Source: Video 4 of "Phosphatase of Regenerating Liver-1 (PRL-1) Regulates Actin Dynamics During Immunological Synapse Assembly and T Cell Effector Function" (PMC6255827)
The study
The authors examine the expression, location and function of PRLs, a small family of dual specificity phosphatases, during activation of human CD4 T cells. They focus on PRL-1 at the immunological synapse, the contact a T cell forms with an antigen presenting cell.

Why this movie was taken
To image two tagged proteins at the established contact with higher spatial and temporal resolution than confocal microscopy. A live Jurkat cell (human CD4 T cell line) carries CD3ζ-mCherry (red; CD3ζ is a T cell receptor complex subunit) and GFP-PRL-1 (green). It sits on glass coated with ICAM1-Fc, anti-CD3ε and anti-CD28, an activating surface that stands in for the partner cell. Imaging is TIRF microscopy, which shows only what lies close to the glass (stated penetration depth 200 nm). Left: red channel in grey. Middle: green channel in grey. Right: merge. One frame per second; printed clock (min:s) from 00:00 to 02:00. Scale bar 5 µm.

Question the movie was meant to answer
How are PRL-1 and CD3ζ distributed at the contact over time, and how do their positions relate?

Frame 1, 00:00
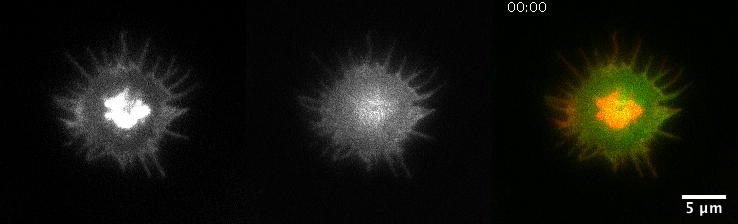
This Jurkat T cell has spread on a surface that replaces the antigen presenting cell: anti-CD3ε engages its T cell receptors, anti-CD28 gives costimulation, and ICAM-1 holds the integrin LFA-1. In T cells generally, engaged receptors gather into signalling microclusters that actin flow and dynein carry inward to a central cluster, where signalling is wound down and receptors are internalised. The centrosome also docks beneath the contact, bringing endosomes that hold a further pool of CD3ζ. PRL-1 is a prenylated phosphatase, able to sit on plasma membrane and endosomes, so the movie asks whether it follows the receptor or has its own pattern.

The synapse is already mature: most CD3ζ lies in a dense, lobed central mass about 5 µm across with a dimmer gap inside it, so the main inward sorting happened before filming. Weaker CD3ζ remains around the periphery and along thin membrane spikes, which could be filopodia or retraction fibres.

PRL-1 is much less segregated. It covers the whole contact and the spikes, as expected for a membrane-bound protein, with a modest, grainy enrichment at the centre that overlaps the CD3ζ region and seems to include its gap. These grains may be vesicles near the membrane; their movement should help tell.

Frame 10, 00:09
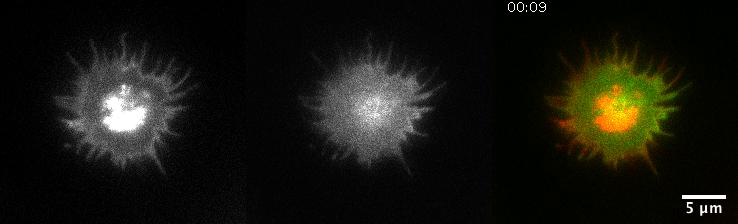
The central CD3ζ pool is remodelling within seconds while the cell's spread area and most of its spikes hold steady, so this is local traffic rather than the whole contact shifting. The compact mass opens into lobes around a wider gap by 00:03–00:04, a separate CD3ζ body stands beside it at 00:06 and has faded almost in place by 00:08, and by 00:09 a crescent lies along one side of the gap. That last exposure is about a fifth brighter over the whole cell, so the crescent's solid look says little.

Receptors held by glass-bound anti-CD3ε should barely move at this pace. Much of the mass is therefore probably endosomal CD3ζ beneath the membrane, moving on microtubules near the centrosome and in and out of the thin TIRF layer. This weakens my earlier reading of the mass as the product of inward surface sorting.

PRL-1 keeps its broad membrane distribution and central enrichment, including where CD3ζ thins out. It shares the central region without visibly copying each CD3ζ rearrangement; its grains are too faint to follow individually.

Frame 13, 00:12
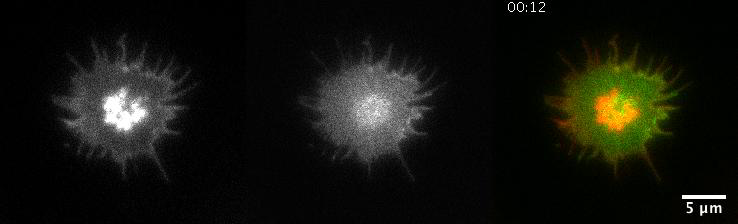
The CD3ζ pool keeps changing its internal arrangement without leaving the synapse centre. By 00:12 it is a cluster of lobes roughly 1 µm across, with small dim pits between them and an arm that has partly split off along the gap. The contrast with the solid crescent of 00:09 overstates the change: that exposure was about a fifth brighter and saturated the display, pits were already visible at 00:08, and the pool covers about 15 µm² throughout. The peripheral membrane and spikes barely change, so the contact itself is stable. This fits a crowd of endosomes shuffling beneath the membrane, some probably lifting out of the TIRF layer, better than surface receptors flowing inward.

PRL-1 stays concentrated in the same central zone, including the side where CD3ζ is sparse. At 00:09 and 00:11 its grains hint at a small ring around a dim spot, near the inner edge of the CD3ζ gap. Both proteins could be arranged around the docked centrosome, PRL-1 on vesicles closest to it, but nothing here marks the centrosome and the ring is faint by 00:12.

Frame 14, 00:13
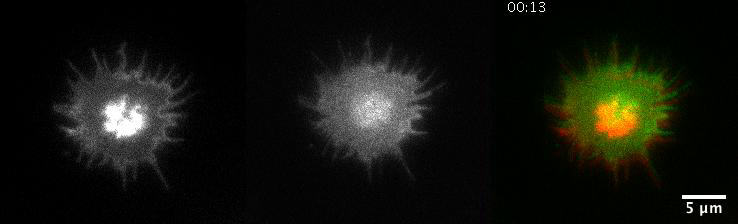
The CD3ζ pool partly regroups within this second. The lower lobes that were notched at 00:12 close into a more continuous mass, the arm beside the gap draws in and joins it more broadly, and the gap narrows to a cleft. One of the small pits survives as a slit. So the lobes are loosely joined and rearrange quickly, as expected if closely packed CD3ζ endosomes jostle together beneath the synapse; movement in depth within the TIRF layer could contribute.

The roughly 0.9 µm displacement of the whole CD3ζ picture is not receptor transport: its membrane spikes shift with the central mass while the same spikes in the PRL-1 channel stay put, so the channels are misaligned here and overlap in the merge misleads.

Allowing for that, PRL-1 still covers the contact membrane, with its grainy enrichment near the cleft. It does not visibly follow the CD3ζ regrouping, and no clear ring is visible.

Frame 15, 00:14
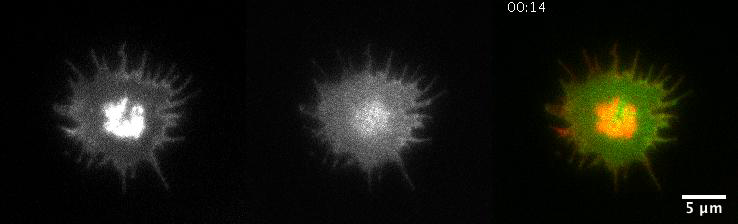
CD3ζ stays pooled at the synapse centre while the cleft through it deepens: the side arm that drew in at 00:13 again stands apart as an upright lobe, while the lower lobes remain joined in a compact mass. Reopening within a second again suggests loosely packed endosomes beneath the membrane, though small movements in depth could contribute.

PRL-1 is not redistributing, although its whole picture moves. Its central enrichment, membrane edge and spikes shift together by about 1 µm, the displacement CD3ζ showed a second earlier, and the spikes of the two channels coincide again. The sample or stage probably moved between the two exposures at 00:13, so that misalignment was temporary.

With the channels realigned, PRL-1 enrichment lies within the CD3ζ region and extends into its cleft, where CD3ζ is weak. PRL-1 therefore shares the central zone without matching the receptor's fine pattern, consistent with a partly different set of membranes.

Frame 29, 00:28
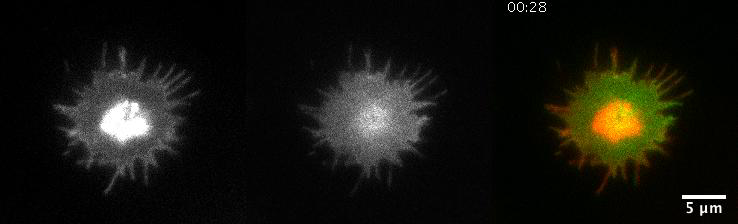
The CD3ζ pool passes through several arrangements and ends slightly broader, without leaving the synapse centre. Its cleft first spreads into branches (00:16), then the lobes enclose it as a ring (00:19–00:21). The ring opens on one side by 00:23, and the pool then closes up until only a small dim notch remains at 00:28. Recurrence of the gap in much the same place suggests that something organises the pool, perhaps the docked centrosome with CD3ζ endosomes crowding around it. The late filling is easily overread, because the whole contact is about 10% brighter at 00:28; the pool's area grows by only about a tenth, so a few endosomes entering the TIRF layer would be enough.

No stream of clusters arrives from the periphery, but one CD3ζ spot appears about 2 µm beyond the upper border at 00:20, edges some 0.3 µm toward the pool by 00:22 and is gone at 00:23. It is probably a single endosome that moved on or left the TIRF layer.

PRL-1 hardly changes: its enrichment stays over the gap and adjoining CD3ζ whether the ring is open or closed, supporting a shared central zone but partly separate membranes.

The cell edge is less static than I said: lower spikes swing sideways over seconds and shorten, in both channels. Such free movement favours filopodia or loosely held fibres over firmly anchored retraction fibres.

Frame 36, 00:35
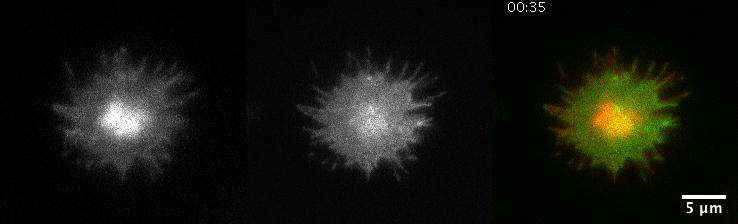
CD3ζ keeps reorganising at the synapse centre: the pool closed up at 00:28 loosens by 00:30 into lobes around a reopened cleft, then thickens again by 00:32–00:34 around narrow internal slits. A CD3ζ spot about 0.5 µm across stands some 1.6 µm outside its upper border at 00:29 and slightly closer at 00:30. By 00:31 two spots lie within a micron of the border, and spots remain there to 00:34. They are probably endosomes exchanging with the pool; the first seems to approach it, though its identity is uncertain once two are present.

The spikes soften in both channels from 00:31–00:32, so the focus is already leaving the glass-bound membrane. This probably helps deeper spots to stand out, along with the looped CD3ζ outlines at the right margin, faintly echoed by PRL-1, which suggest raised membrane folds. It also helps the long lower spike to fade, but that spike is absent from the sharp PRL-1 image at 00:35, so it has probably retracted or lifted off.

The smooth CD3ζ mass at 00:35 is not dispersal: its spikes blur too, so that exposure is defocused. PRL-1 still covers the contact with a modest central enrichment and shows no obvious counterpart to the CD3ζ spots.

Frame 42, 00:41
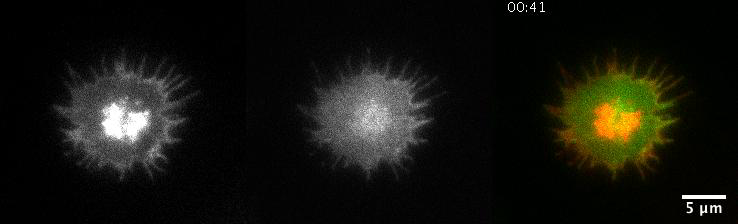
CD3ζ remains pooled at the synapse centre while its lobes part and close around a recurring cleft. Two lobes are already resolved at 00:36, confirming that 00:35 was defocused rather than dispersed. They pack together at 00:37, separate into four or five by 00:38, close to a slit at 00:39 and reopen at 00:40. By 00:41 CD3ζ forms two halves divided by a narrow cleft, with faint spots along the upper border; a somewhat brighter exposure makes the halves look denser than they are. This repeated opening in nearly the same place, without inward-moving clusters, still favours endosomes shuffling around a fixed organiser, probably the centrosome.

CD3ζ also strengthens along the right and lower-right margin from 00:39, forming a patchy band at the spike bases by 00:41 that stands out from the rest of the edge. PRL-1 shows no matching gain, so this may be local receptor enrichment as well as the membrane folding I suggested, though focus differs slightly between channels.

PRL-1 keeps its broad membrane coverage and central enrichment, including over the cleft, whichever way the CD3ζ lobes are arranged.

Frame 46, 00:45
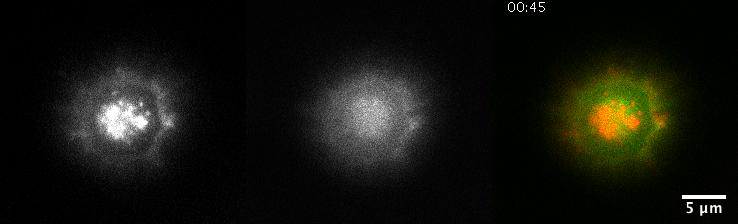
The CD3ζ pool closes from two halves into a horseshoe (00:42), then a lumpy ring around a dim centre (00:43), still without leaving the synapse centre. At 00:44 a thin CD3ζ process about 1 µm long projects from its lower right, probably an endosomal tubule or a carrier moving along a microtubule; it is not visible at 00:45.

At 00:45 the membrane spikes blur away in both channels while CD3ζ spots in and above the pool stay crisp. A simultaneous loss around the whole edge means a focus shift rather than retraction, and it probably places these spots deeper than the glass-bound membrane, the best support so far for endosomes. A fold and bright knot at the right margin also stay in focus and appear in PRL-1 too, favouring raised membrane over the selective receptor enrichment I suggested there.

PRL-1 keeps its central enrichment, with a brief hint of a ring near the CD3ζ gap at 00:42, but shows no matching tubule or spots.

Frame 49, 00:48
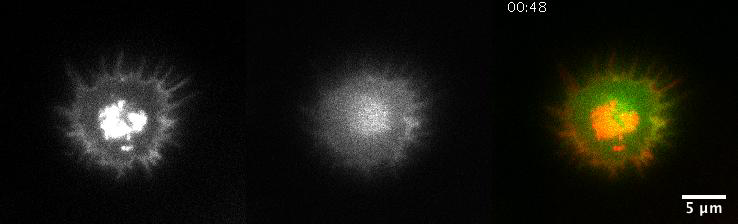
CD3ζ stays pooled at the synapse centre, and a separate CD3ζ body now lies below it. A faint spot appears about 1 µm from the pool at 00:47; by 00:48 it is a bright, two-part body just over 1 µm long, lying crosswise, with a short stub of the pool pointing toward it. It is probably an endosome or tubule, but it lies about 3 µm from where the thin process projected at 00:44, so nothing links the two to one microtubule route. Its first appearance during refocusing hides whether it left the pool, is approaching it or rose from deeper in the cell.

The CD3ζ spikes return around the whole edge by 00:48, while PRL-1 spikes are still blurred; their recovery confirms that the loss was defocus. At 00:46 the right lobe stays sharper than the rest of the pool, so it probably reaches deeper into the cell. Once refocused, CD3ζ again shows the familiar cleft, in a mass made to look denser by a brighter exposure.

PRL-1 remains enriched centrally, including over the cleft, with no visible counterpart to the detached body. Its persistent patch at the right margin still suits folded membrane.

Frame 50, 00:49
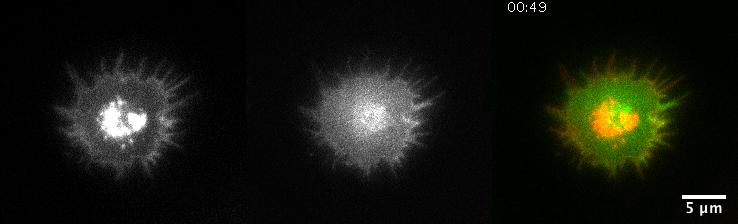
The CD3ζ body below the pool breaks up within a second, and about half of the signal there is lost. Where a bright, two-part structure lay at 00:48, only a small, dim spot remains near its left end, and the stub of the pool that pointed toward it now appears as a separate spot about 0.5 µm across. Receptors bound to anti-CD3ε on the glass should not rearrange this fast, so this is probably an endosome or tubule that broke up or moved partly out of the TIRF layer. The refocusing still under way and a dimmer exposure could contribute, and one frame cannot show which way the spots are travelling.

The pool's cleft widens, leaving the right lobe joined only near its lower end, and the upper tip thins into small clumps.

PRL-1 spikes sharpen only now. The PRL-1 patch at the right margin partly resolves into bright spikes and their bases, so folding alone no longer explains it. PRL-1's central enrichment still covers the cleft, with no clear counterpart to the CD3ζ spots.

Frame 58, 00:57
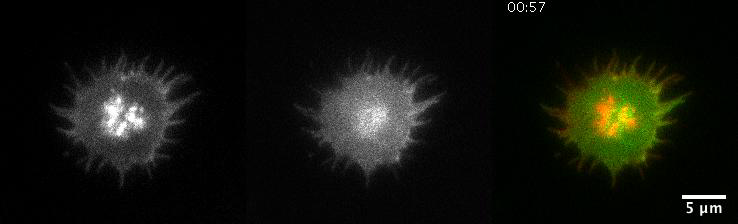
The CD3ζ pool slowly loosens, then breaks into smaller parts within a second, still at the synapse centre. Its cleft widens from 00:50 to 00:54, leaving the right lobe joined to the rest only low down. Between 00:56 and 00:57 both sides split into dimmer lobes about 0.5–1 µm across. Sharp spikes around the edge argue against simple defocus; endosomes probably spread apart or lifted partly out of the TIRF layer, though a slight focus shift toward the glass could also dim deeper ones.

The small CD3ζ spot below the pool holds its place, brightens at 00:52 and is gone at 00:53. That suggests a paused endosome moving in depth, with no visible sideways route.

PRL-1 remains enriched over the cleft and adjoining lobes, without a matching break-up. Its right-margin knot, bright at 00:53, weakens by 00:57. At the lower edge, a spike lengthens in both channels from 00:54, showing that this margin can extend again after the earlier loss.

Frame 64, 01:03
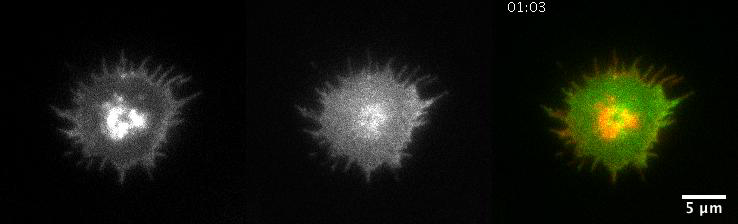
The CD3ζ pool regroups, so the break-up at 00:57 was a brief loosening rather than the start of dispersal. Its lobes pack into a dense mass by 00:58, separate around a gap at 00:59–01:00, then draw together again until they nearly enclose a small dim hole at 01:03, with a few small clumps trailing from the upper tip. Because the pool tightens and loosens in place with no CD3ζ stream arriving from the periphery, this still fits endosomes crowding around a central organiser, probably the centrosome, though slight changes in depth could alter how joined the lobes look.

PRL-1 stays enriched over the same region, including the CD3ζ hole, where it stands out in the merge at 01:03. Its enrichment looks briefly elongated at 00:58 and more compact and grainy at 01:03, but shows no matching lobes. The rise in PRL-1 signal at 01:03 spans the whole contact in one second, so it is more likely an illumination or focus change than recruitment. The cell edge and most spikes hold.

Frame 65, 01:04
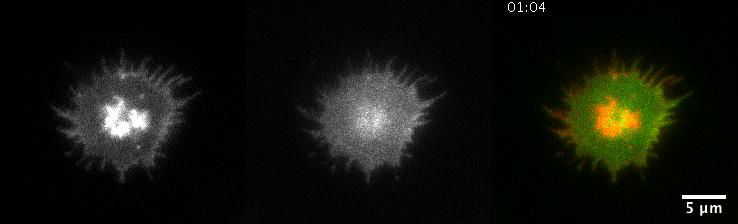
PRL-1 was not recruited to the synapse at 01:03. Its signal falls back at 01:04 across the central enrichment, surrounding membrane and right margin alike, and a rise and fall shared by the whole contact within two seconds fits a brief illumination or focus fluctuation. PRL-1's relative enrichment at the centre persists, though it looks smoother and its grains are harder to separate, so the compact, grainy look at 01:03 probably owed something to that brighter exposure.

CD3ζ stays pooled in the same place with only a small rearrangement. Its lobes remain packed around the small hole, while the right lobe is set off more clearly by a notch from above. Faint CD3ζ spots stand out above and below the right side of the pool, possibly single endosomes, but one frame gives no direction of travel. PRL-1 still fills the CD3ζ hole, so the two proteins continue to share the central zone without matching in detail.

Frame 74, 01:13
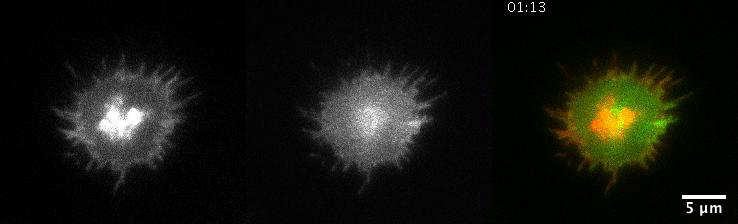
The CD3ζ pool opens and rejoins again, and small parts detach briefly from its left side. The right lobe separates by 01:07 and remains rounded through 01:10. Above a low junction the two sides form a notched V by 01:13. Meanwhile a tongue extends from the left side at 01:07. A spot about 0.4 µm across lies just beyond that position at 01:08, a tongue is back at 01:09, and a separate spot stands about 1 µm from the pool at 01:10 and is gone at 01:11. This could be one endosome detaching, rejoining and detaching again before leaving the TIRF layer, or two different ones. The alternation argues against steady outward transport along one track.

PRL-1 stays enriched over the pool and its notch, with no clear matching spot. At the right margin, PRL-1 builds from about 01:08 into a bright wedge by 01:13, with little CD3ζ gain. That weakens simple membrane folding and suggests local PRL-1 enrichment, although focus may differ between channels. The lower spike lengthens in both channels, so this edge is still protruding.

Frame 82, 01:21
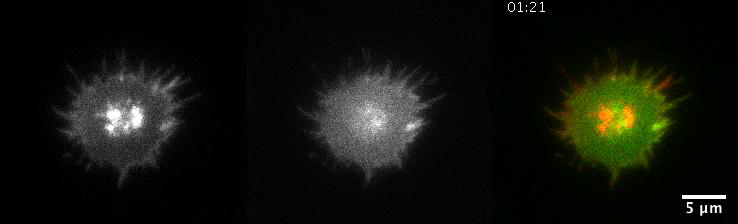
The CD3ζ pool packs together and then opens abruptly, again without leaving the synapse centre. The upper arm of its left side breaks into small clumps by 01:16 and is largely gone at 01:17, when both sides form a dense, notched block that lasts to 01:20. By 01:21 the low junction has nearly vanished, leaving an upright right lobe facing two or three smaller left bodies across a dim gap. Receptors held on the glass should not clear this quickly, so linking endosomes probably lifted out of the TIRF layer; the membrane dims slightly too, so focus or illumination may exaggerate the loss.

PRL-1 does not split with CD3ζ. At 01:21 its brightest grains lie in the gap and beside the right lobe, the position expected of vesicles nearer a central organiser, though one noisy frame cannot establish that.

At the right margin, PRL-1 remains strong, but CD3ζ now brightens there too by 01:20–01:21. This weakens my case for PRL-1-specific enrichment and revives membrane folding or closer contact as a contributor.

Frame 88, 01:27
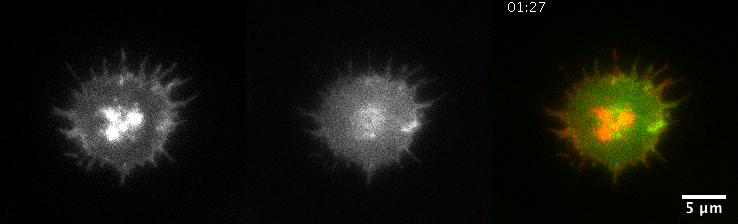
The CD3ζ pool rejoins after its split at 01:21, again without leaving the synapse centre. The low junction returns by 01:23, and by 01:24 the two sides form a thick, notched U. At 01:25–01:26 they separate into four or five bodies and the pool's area falls by about a quarter while peripheral CD3ζ holds, so some of it has probably left the TIRF layer. The bodies pack by 01:27 into a clover whose lobes meet at a small central body. That body holds its place between the lower-left and right lobes from 01:25, as expected if endosomes regroup around a fixed organiser, though changes in depth could also make and break these links. A faint CD3ζ spot above the gap stays put through 01:22 and then fades, more like movement in depth than outward transport.

PRL-1's grains beside the right lobe at 01:21 become a rounder central enrichment by 01:22, so they are weak evidence for vesicles at an organiser. At 01:27 a PRL-1 grain lies just below the CD3ζ junction, perhaps a separate vesicle, seen clearly only in that frame. PRL-1 remains strong at the right margin, but its wedge has narrowed into a thinner, spike-like streak, which suggests remodelling of folded membrane or spike bases.

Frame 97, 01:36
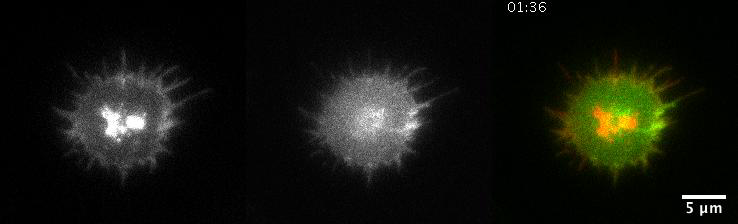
The CD3ζ pool sorts back into two halves without leaving the synapse centre, and its left side does most of the rearranging. The clover loosens at 01:28, and by 01:30 the lower-left lobe joins the right one through the small central body. By 01:33 the left side is several small bodies, which pack by 01:36 into one irregular mass separated from the right lobe by a narrow cleft. The right lobe remains a compact unit, so it is probably a larger endosome or a tightly held cluster, while the left bodies keep swapping neighbours or shifting in depth.

PRL-1 stays enriched over both halves and the cleft. At 01:36 its brightest grains lie along the upper edge of the right lobe, though only in that frame.

At the right margin, a spike grows outward by a little over 1 µm in both channels, probably a filopodium. The PRL-1 patch lies near its base, and from 01:32 a thin PRL-1 streak points inward from it without a clear CD3ζ match. It could be a membrane fold or a tubule.

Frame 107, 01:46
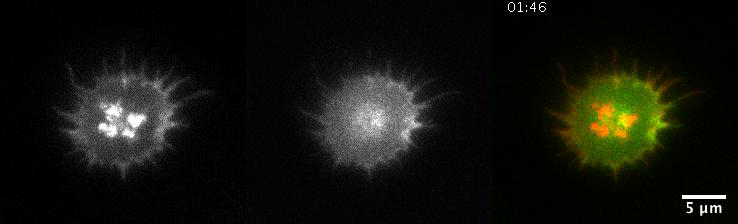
The CD3ζ pool opens from two halves into four or five bodies around a dim centre, still within the synapse centre. The left side loosens first, into clumps at 01:39, and by 01:41 it has gathered into upper and lower bodies. The right lobe lengthens downward meanwhile. At 01:43 it is still continuous with the lower left, but those links part by 01:44, and by 01:46 its lower portion stands alone. The right lobe was therefore not the single tight unit I proposed; it probably held several endosomes. The spikes stay sharp, so defocus does not explain the separation, although links could have lifted out of the TIRF layer.

PRL-1 stays in the middle instead of dividing: at 01:46 its brightest grains lie in the central gap and along the inner edge of the right lobe. Similar placement at 01:21 makes vesicles near a central organiser more plausible, though still unproven.

At the right margin, the PRL-1 patch broadens around 01:38–01:39 without matching CD3ζ gain, then shrinks toward the spike bases, so this enrichment is transient. The long spike there bends but persists.

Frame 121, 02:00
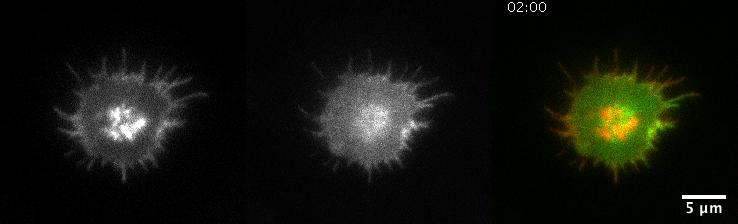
The CD3ζ pool ends the movie still clustered at the synapse centre, but smaller and more divided than at the start. The bodies separated at 01:46 begin to relink by 01:48. The left side splinters into small bodies at 01:53, while an arm at its upper left persists until 01:56. A CD3ζ body breaks away below the right lobe at 01:50, stands alone at 01:52 and merges with its downward extension at 01:53, and the right lobe then forms a dense oblique mass. By 01:58 the lobes nearly ring a dim gap, and by 02:00 the arm is gone.

The pool's area has fallen from about 15 to 11 µm², with a minimum near 8 µm² around 01:33, while peripheral CD3ζ is as bright as at the start. CD3ζ has therefore been lost selectively from the pool's TIRF layer, probably as endosomes lifted away, although bleaching of a slowly renewed pool could contribute. Breaking and rejoining in one place still best fits endosomes held near a central organiser, probably the centrosome, though no marker confirms either.

PRL-1 finishes as a broad, rounded enrichment over the pool and its gaps. The grains at 01:46 do not persist, so they remain weak evidence for vesicles at an organiser. PRL-1 thus shares the receptor's central zone without visibly following its rearrangements.

At the right margin, both proteins brighten in a band around 01:51–01:53, favouring folding or closer contact. By 02:00 PRL-1 shrinks to a knot where the edge is indented, suggesting local membrane retraction.

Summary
On this activating surface, the Jurkat cell engages its T cell receptors through anti-CD3ε and costimulation through anti-CD28, while ICAM-1 holds its integrins. In T cells generally, receptors collect centrally and the centrosome docks beneath the contact, bringing endosomes that carry more CD3ζ [PMC6616304]. Here the synapse is already mature at 00:00, with most CD3ζ in a central pool. For two minutes the pool opens, splits and rejoins without leaving the centre: it is ring-like at 00:19–00:21, closed up at 00:28, loosened at 00:57, split at 01:21 and clustered around a gap at 02:00. Such rapid, reversible change, with no visible inward stream, suggests that endosomes make up much of the pool. Its area also falls, from about 15 to 11 µm² with a minimum near 01:33, while peripheral CD3ζ stays as bright. CD3ζ is thus lost selectively from the pool's TIRF layer, through endosomes lifting away or bleaching of a slowly renewed pool. PRL-1 covers the contact membrane and stays enriched about twofold centrally, including over the gaps. The spread area holds steady while spikes retract, regrow and bend, and PRL-1 brightens at one margin.

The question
The movie answers this partly. Both proteins are enriched at the synapse centre and present in the peripheral membrane and spikes. CD3ζ is strongly concentrated in a lobed, changing pool; PRL-1 is broader, with a rounded enrichment that persists throughout and is centred roughly 0.4–1 µm to one side of the CD3ζ pool. Frames 00:00, 00:28, 00:49, 01:13 and 02:00 show that they share this zone, while PRL-1 also occupies CD3ζ-poor gaps and does not visibly copy CD3ζ's splitting (clearest at 00:57 and 01:21). Measured over the whole movie, however, PRL-1 is a few percent brighter where and when CD3ζ is brightest, including on average at isolated CD3ζ spots, and a second cell from the study shows the same weak match within its pool. A small share of PRL-1 may therefore ride on CD3ζ endosomes, as expected from work placing PRL-1 in recycling endosomes that carry T cell receptors [PMC7177812], though slight crosstalk between channels could mimic it. Individual shared vesicles cannot be shown, because PRL-1 grains are faint, the CD3ζ display is often saturated, and exposure and focus fluctuate. The movie also shows neither how the pattern formed nor what PRL-1 does.

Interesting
First, the CD3ζ gap recurs in nearly the same place, and PRL-1 fills it. Endosomes may crowd around the docked centrosome, with PRL-1 partly on other membranes nearby. PRL-1 also exchanges quickly between cytosol and membrane [PMC7793866], so a diffusing pool could fill the gap without any vesicles. I am moderately confident about the CD3ζ endosomes, less so about the centrosome. Centrosome and Rab markers, with nocodazole to remove microtubules, would test this.

Second, PRL-1 builds up at the right margin from about 01:08, at first with little CD3ζ gain, and ends as a knot at an indented edge at 02:00. It could mark local recruitment linked to edge remodelling, but CD3ζ brightens in the same place by about 01:20, which keeps folding or closer contact possible. Confidence is low. A neutral membrane marker and an F-actin marker would help separate these.

Third, small CD3ζ bodies appear and vanish outside the pool (00:20–00:22, 00:48–00:49, 01:10, 01:52). One seems to approach the pool at 00:29–00:31, and at 01:07–01:10 a piece detaches, reattaches and detaches again, so exchange is more likely than one-way departure. They may be endosomes; confidence is low to moderate. Faster volumetric imaging, with pH-sensitive CD3ζ to detect fusion, would test this.

